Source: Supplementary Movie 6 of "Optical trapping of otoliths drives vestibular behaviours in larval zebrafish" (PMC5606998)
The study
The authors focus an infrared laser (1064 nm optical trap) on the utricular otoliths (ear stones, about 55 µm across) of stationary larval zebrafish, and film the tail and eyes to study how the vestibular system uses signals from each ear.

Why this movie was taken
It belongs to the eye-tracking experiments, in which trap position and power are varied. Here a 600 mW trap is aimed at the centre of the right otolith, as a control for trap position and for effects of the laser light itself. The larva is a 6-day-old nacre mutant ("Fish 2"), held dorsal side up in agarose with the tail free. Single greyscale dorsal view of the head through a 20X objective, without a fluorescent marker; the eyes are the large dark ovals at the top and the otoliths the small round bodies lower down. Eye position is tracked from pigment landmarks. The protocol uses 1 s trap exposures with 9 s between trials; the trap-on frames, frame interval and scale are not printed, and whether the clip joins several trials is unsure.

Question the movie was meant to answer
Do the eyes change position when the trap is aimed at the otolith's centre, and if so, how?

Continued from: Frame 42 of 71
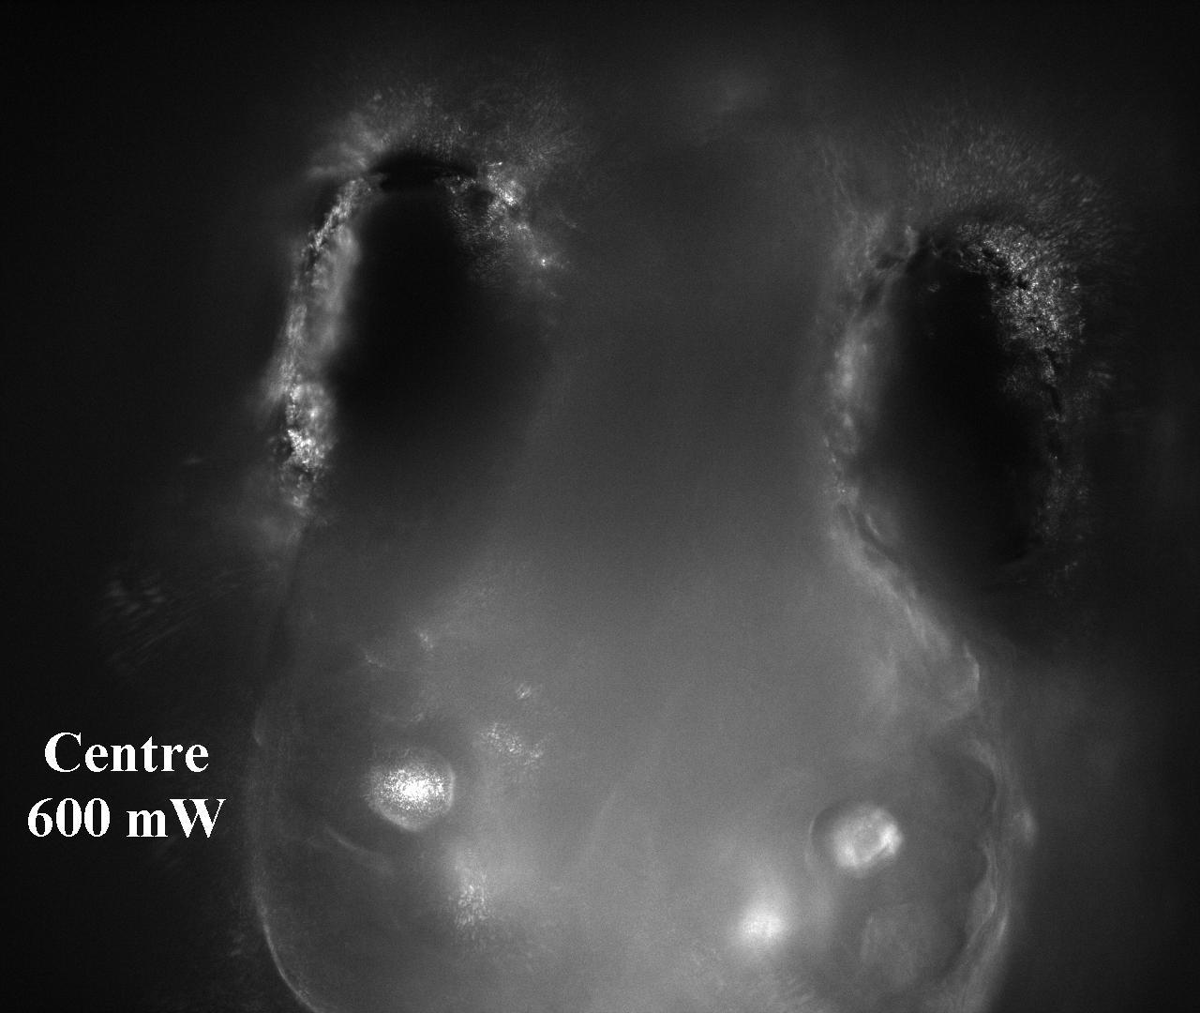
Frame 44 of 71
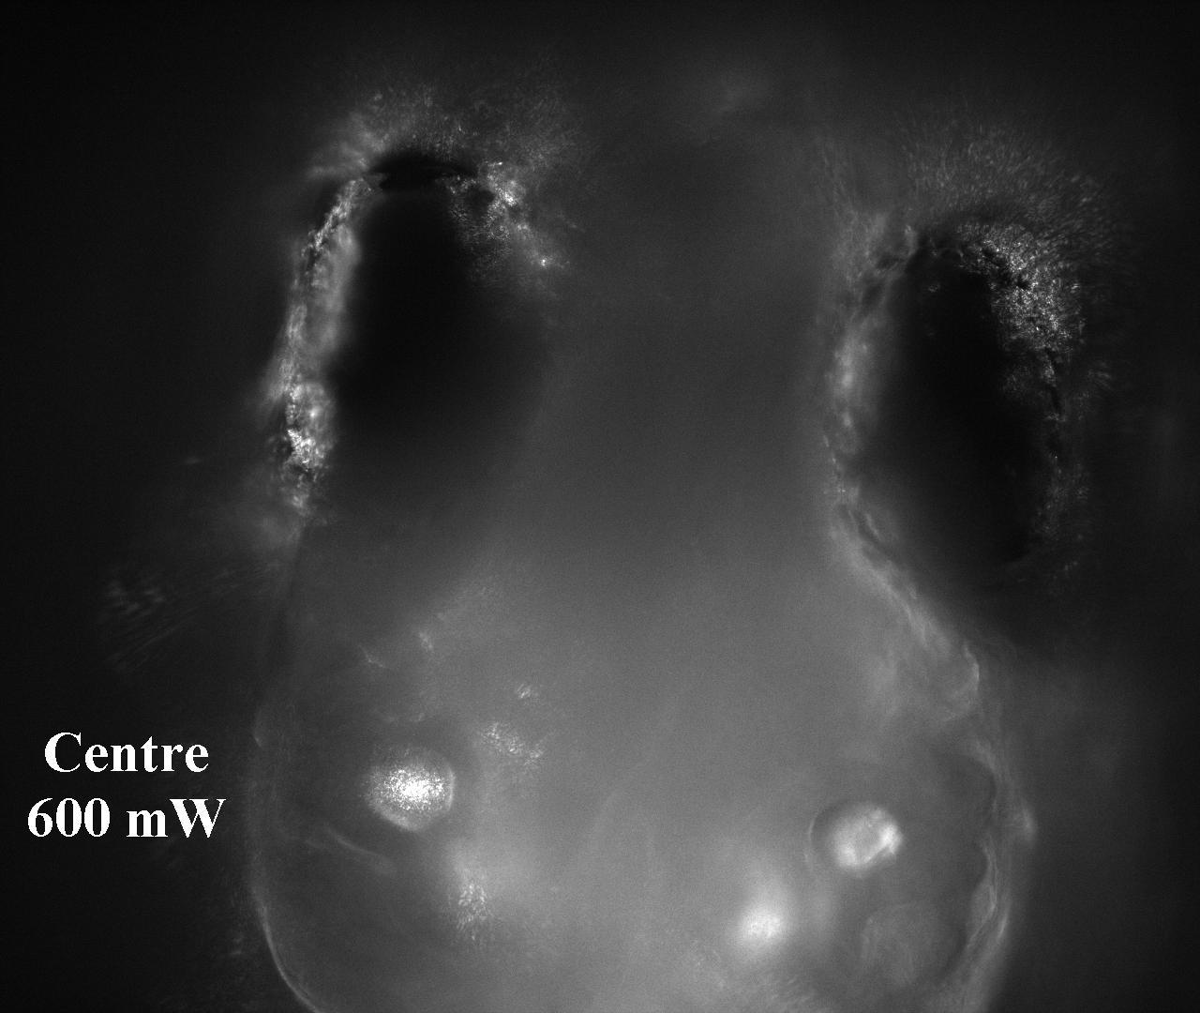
The larva's eyes again give no roll with the centred trap still on. The lit otolith keeps scattering bright speckle inside an unchanged outline, the opposite utricular stone stays seated, and the far-side eye has merely continued its slow nasalward drift. The drive from the two ears to the eye muscles therefore probably remains balanced.

The brightness changes in the hindbrain and beside the unlit capsule belong to the same rhythmic pulsing as before, probably the heartbeat, and they turn neither eye.

These two frames extend the exposure to about a dozen frames without adding a new test. Warming, axial push or light detection still give no eye reflex of the kind a sideways pull produces in this fish, but a rotation too small for these landmarks cannot be excluded. Switch-off will be informative, because an unnoticed offset in eye posture could show itself by relaxing back.

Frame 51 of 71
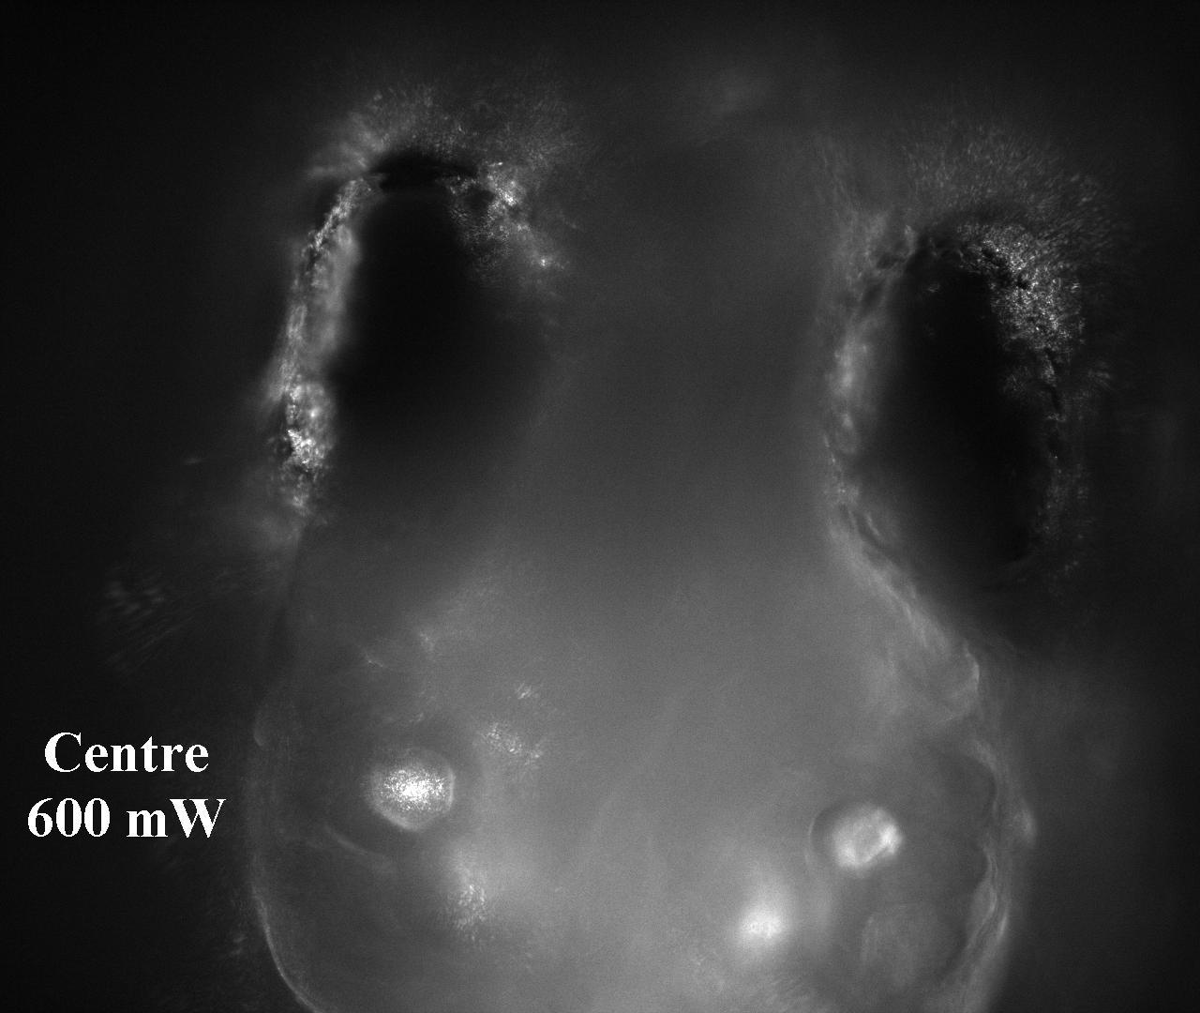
The larva gives no vestibulo-ocular reflex through seven more frame steps of trap exposure: neither eye rolls or makes a saccade, and the targeted otolith keeps scattering the beam inside an unchanged outline. The far-side eye has now turned about 0.5° nasalward since the first frame, at nearly the pre-trap rate. The eye beside the lit ear has edged about a quarter of a micrometre toward the midline, and both ears with their stones have crept backward by about 0.4 µm. The off-centre trap in this same fish shifted both eyes by several micrometres.

The pulses in the hindbrain now come about every five frames instead of six, so the heart has probably sped up by about a fifth during the exposure. Warming, light or general arousal might cause this; the movie does not show which.

The beam has now been on for about 20 frames, which matches the 1 s pulse at 50 ms per frame. A pulse every six frames before the trap would then be about 3.3 beats per second, plausible for a larva whose heart beats at up to about 4 Hz (PMC8771564). The drive from the two utricles to the eye muscles probably remains balanced.

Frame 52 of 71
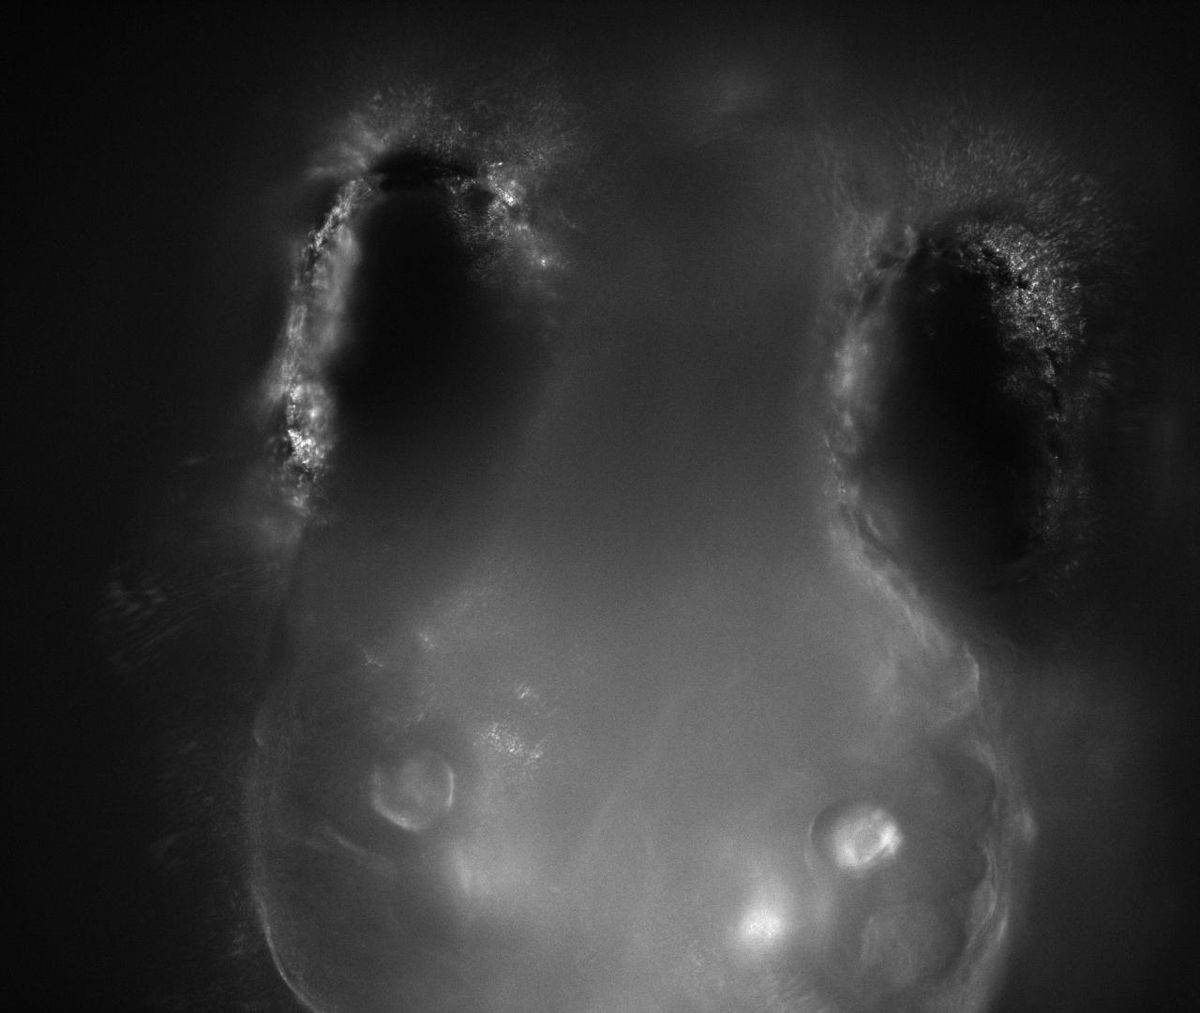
The infrared trap has just switched off. The targeted otolith loses all its internal speckle in one frame, along with the label, and returns to the dim, sharply rimmed stone seen before the exposure. Its rim keeps its place relative to the ear, so the stone shows no recoil toward a rest position. This fits a centred beam that held little net sideways force on it, although a submicrometre or axial displacement could have relaxed unseen.

The speckle over the deeper body behind and medial to it vanishes too, leaving its diffuse glow, which supports the earlier reading of scattered trap light.

Neither eye swings back as after an off-centre pull. The far-side eye shifts outward by roughly 0.2 µm, undoing the tiny shift at onset. Both changes coincide with the beam's light, so they may be a small push and release or only stray light altering its pigment pattern. The vestibular drive to the eye muscles therefore probably stayed balanced, but one frame is too soon to exclude a delayed off-response. The exposure lasted about 20 frames; if it was the 1 s protocol pulse, each frame spans roughly 50 ms.

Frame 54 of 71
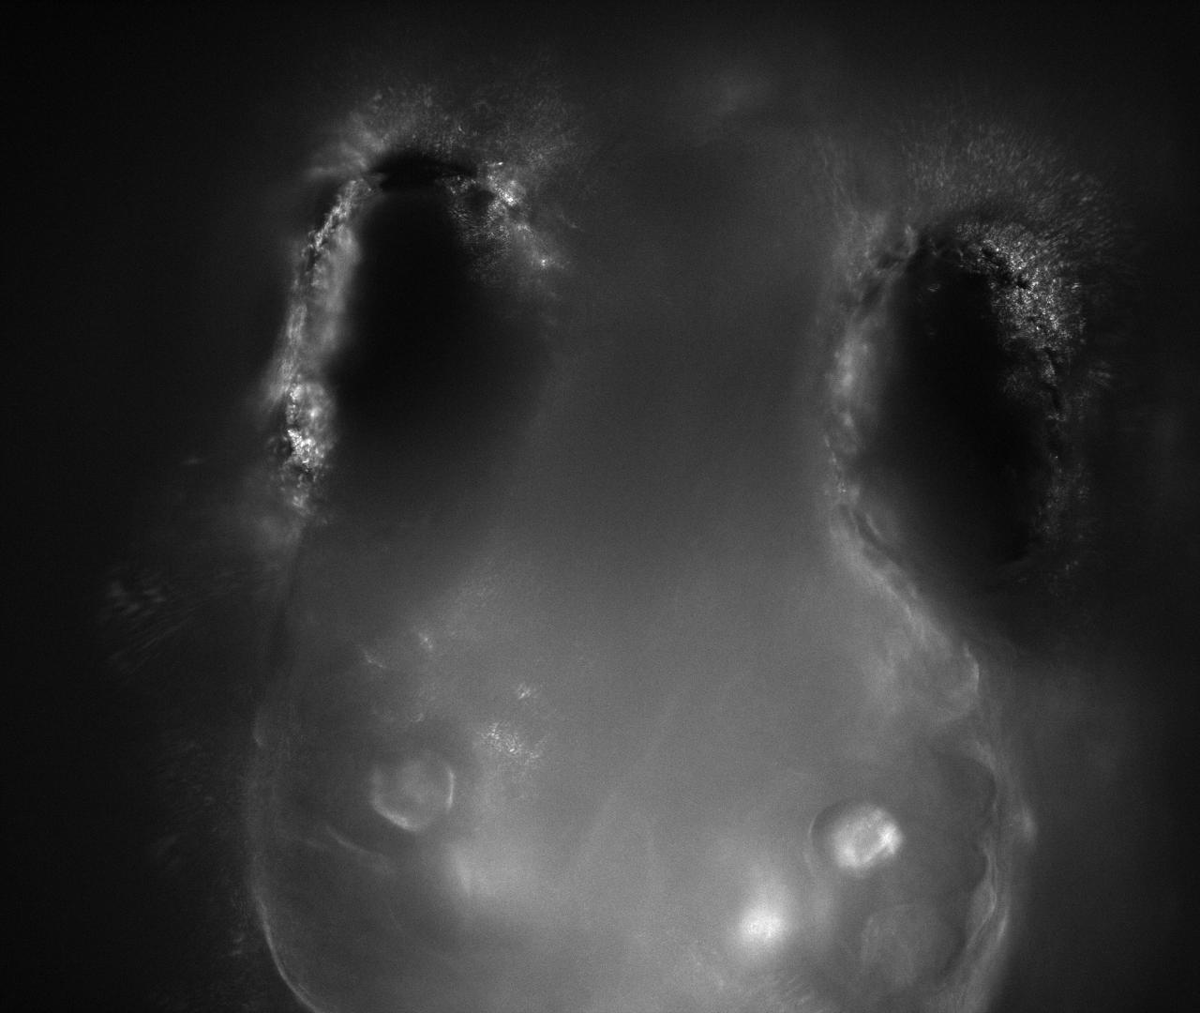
The larva shows no off-response in the first frames after switch-off. The previously lit otolith stays dim and in place, and neither eye rolls back or makes a saccade; the far-side eye only continues the slow nasalward turn it has made since the start. The drive to the eye muscles has therefore probably stayed balanced.

The period after release is a separate test. In other systems, hair cells and their afferents can adapt during a sustained push, and releasing the bundles can then produce a signal of opposite sign. A hidden adapted response might have shown itself as a rebound of both eyes, and none is visible. Nor does any new eye movement accompany the cooling that presumably follows the beam.

If the exposure was the 1 s pulse, only roughly 0.1 s has passed since switch-off, which may be too little for a slow off-response.

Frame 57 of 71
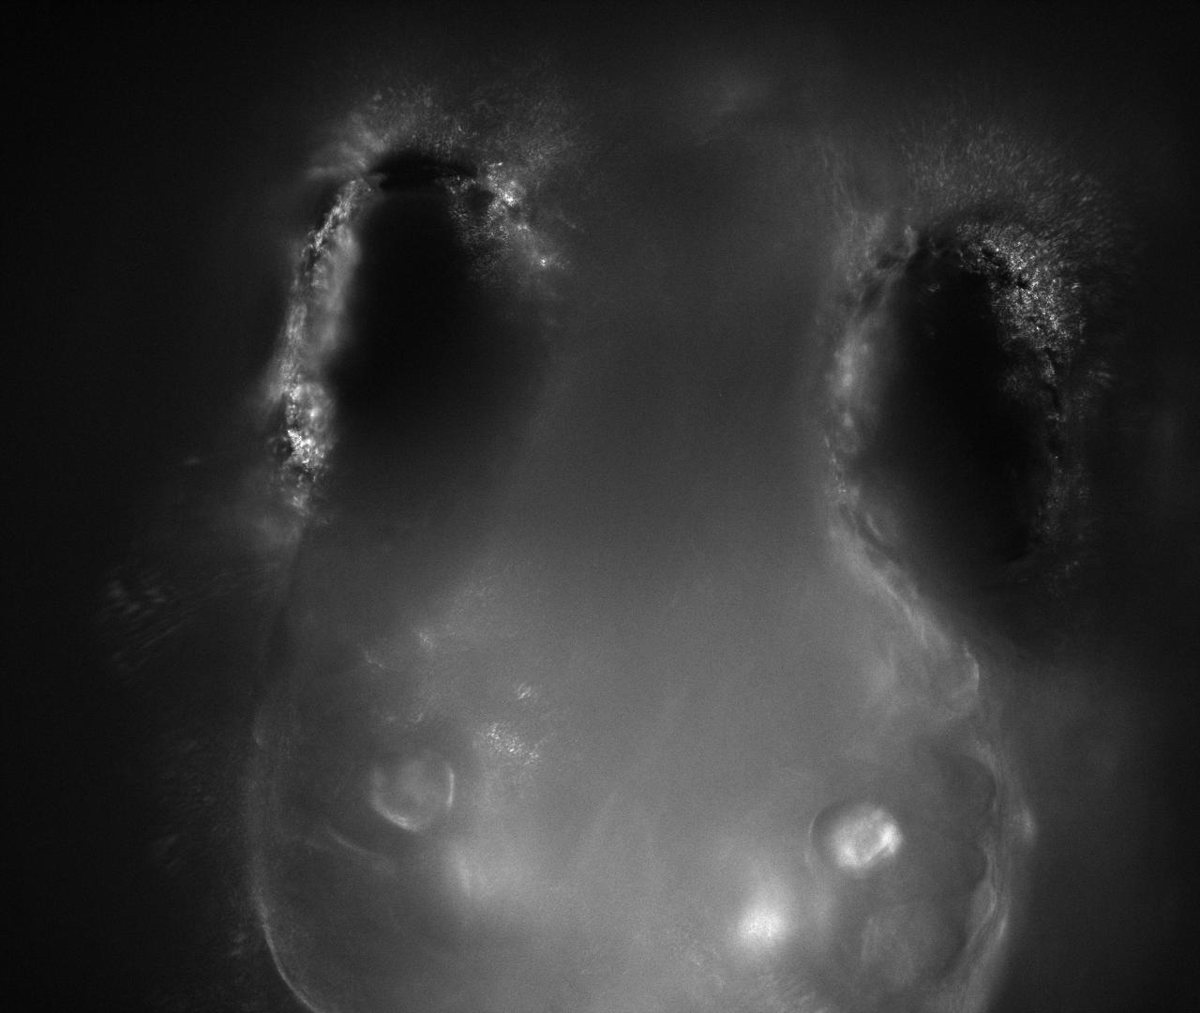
The larva still shows no rebound through three more frame steps after release: neither eye makes a saccade or rolls, and the far-side eye continues its long nasalward drift, so the hindbrain has probably received no new directional signal. The eye beside the previously lit ear is easing back from its tiny shift toward the midline. Because that shift was a fraction of a micrometre and grew and faded gradually, it looks more like slow tissue displacement than a reflex. Both utricular otoliths stay seated, and the rim of the previously lit stone is as sharp as before.

If the exposure was the 1 s pulse, roughly 0.25 s has now passed since switch-off. A prompt off-response from adapted hair cells therefore becomes less likely, although a slow or very small one remains possible. The absence of a roll before, during and after the beam is what a centred trap with no net directional vestibular signal should give.

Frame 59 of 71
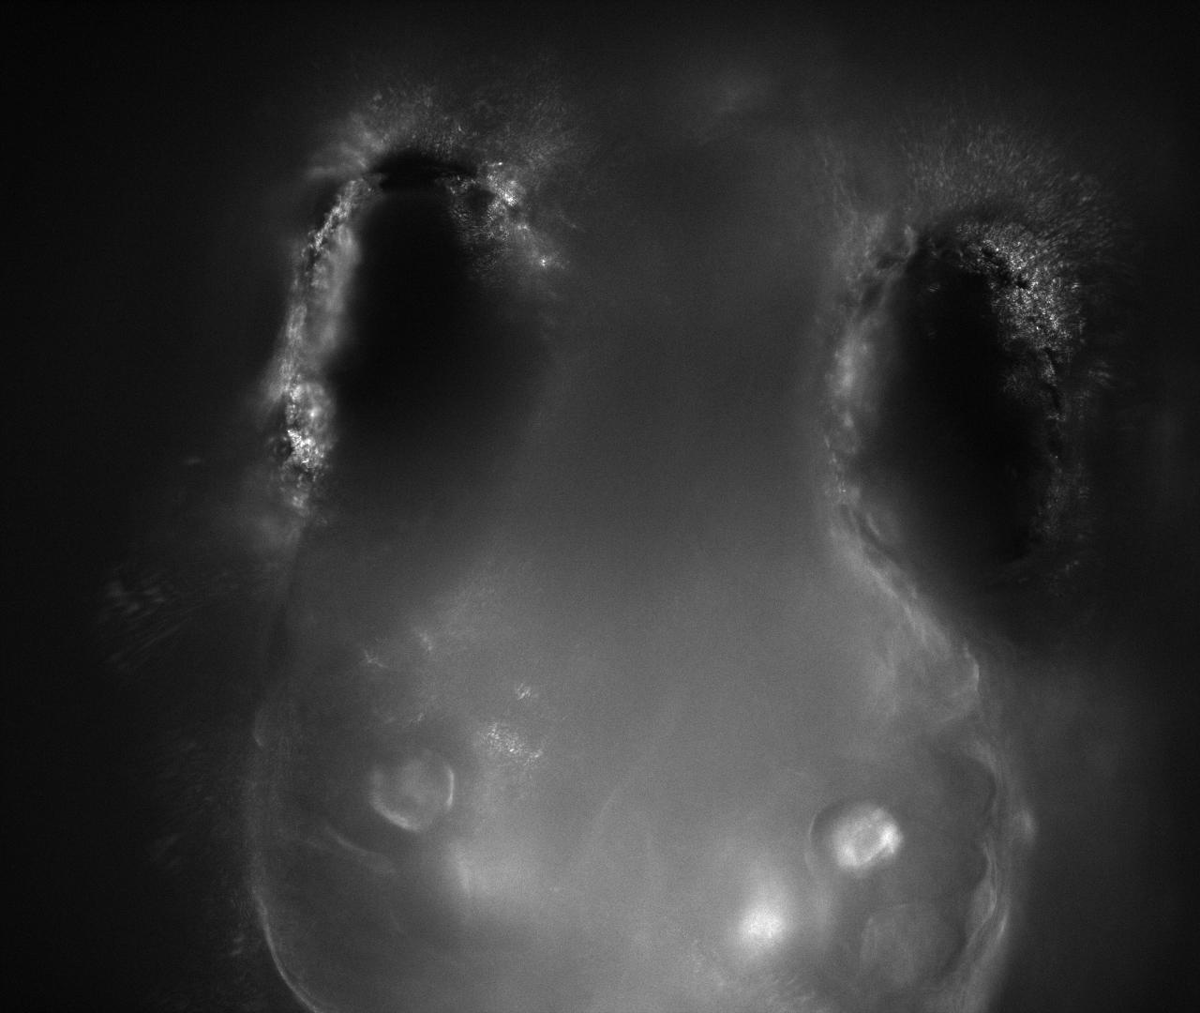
The larva makes no saccade or roll over these two frame steps. The far-side eye has turned about 0.65° nasalward since the first frame and is still moving, while the other eye is settling back toward its starting place. The hindbrain's command has therefore probably not changed abruptly. Both utricular otoliths stay seated, moving only with the head as its tiny backward creep begins to relax.

If the exposure was the 1 s pulse, roughly 0.35–0.4 s has now passed since switch-off. A rebound from adapted hair cells, or an effect of tissue cooling on gaze, would therefore have to be slow or too small for these landmarks to resolve. The hindbrain pulses remain quick, about five frames apart, so if they are heartbeats the faster rate has outlasted the beam without moving eye or ear.

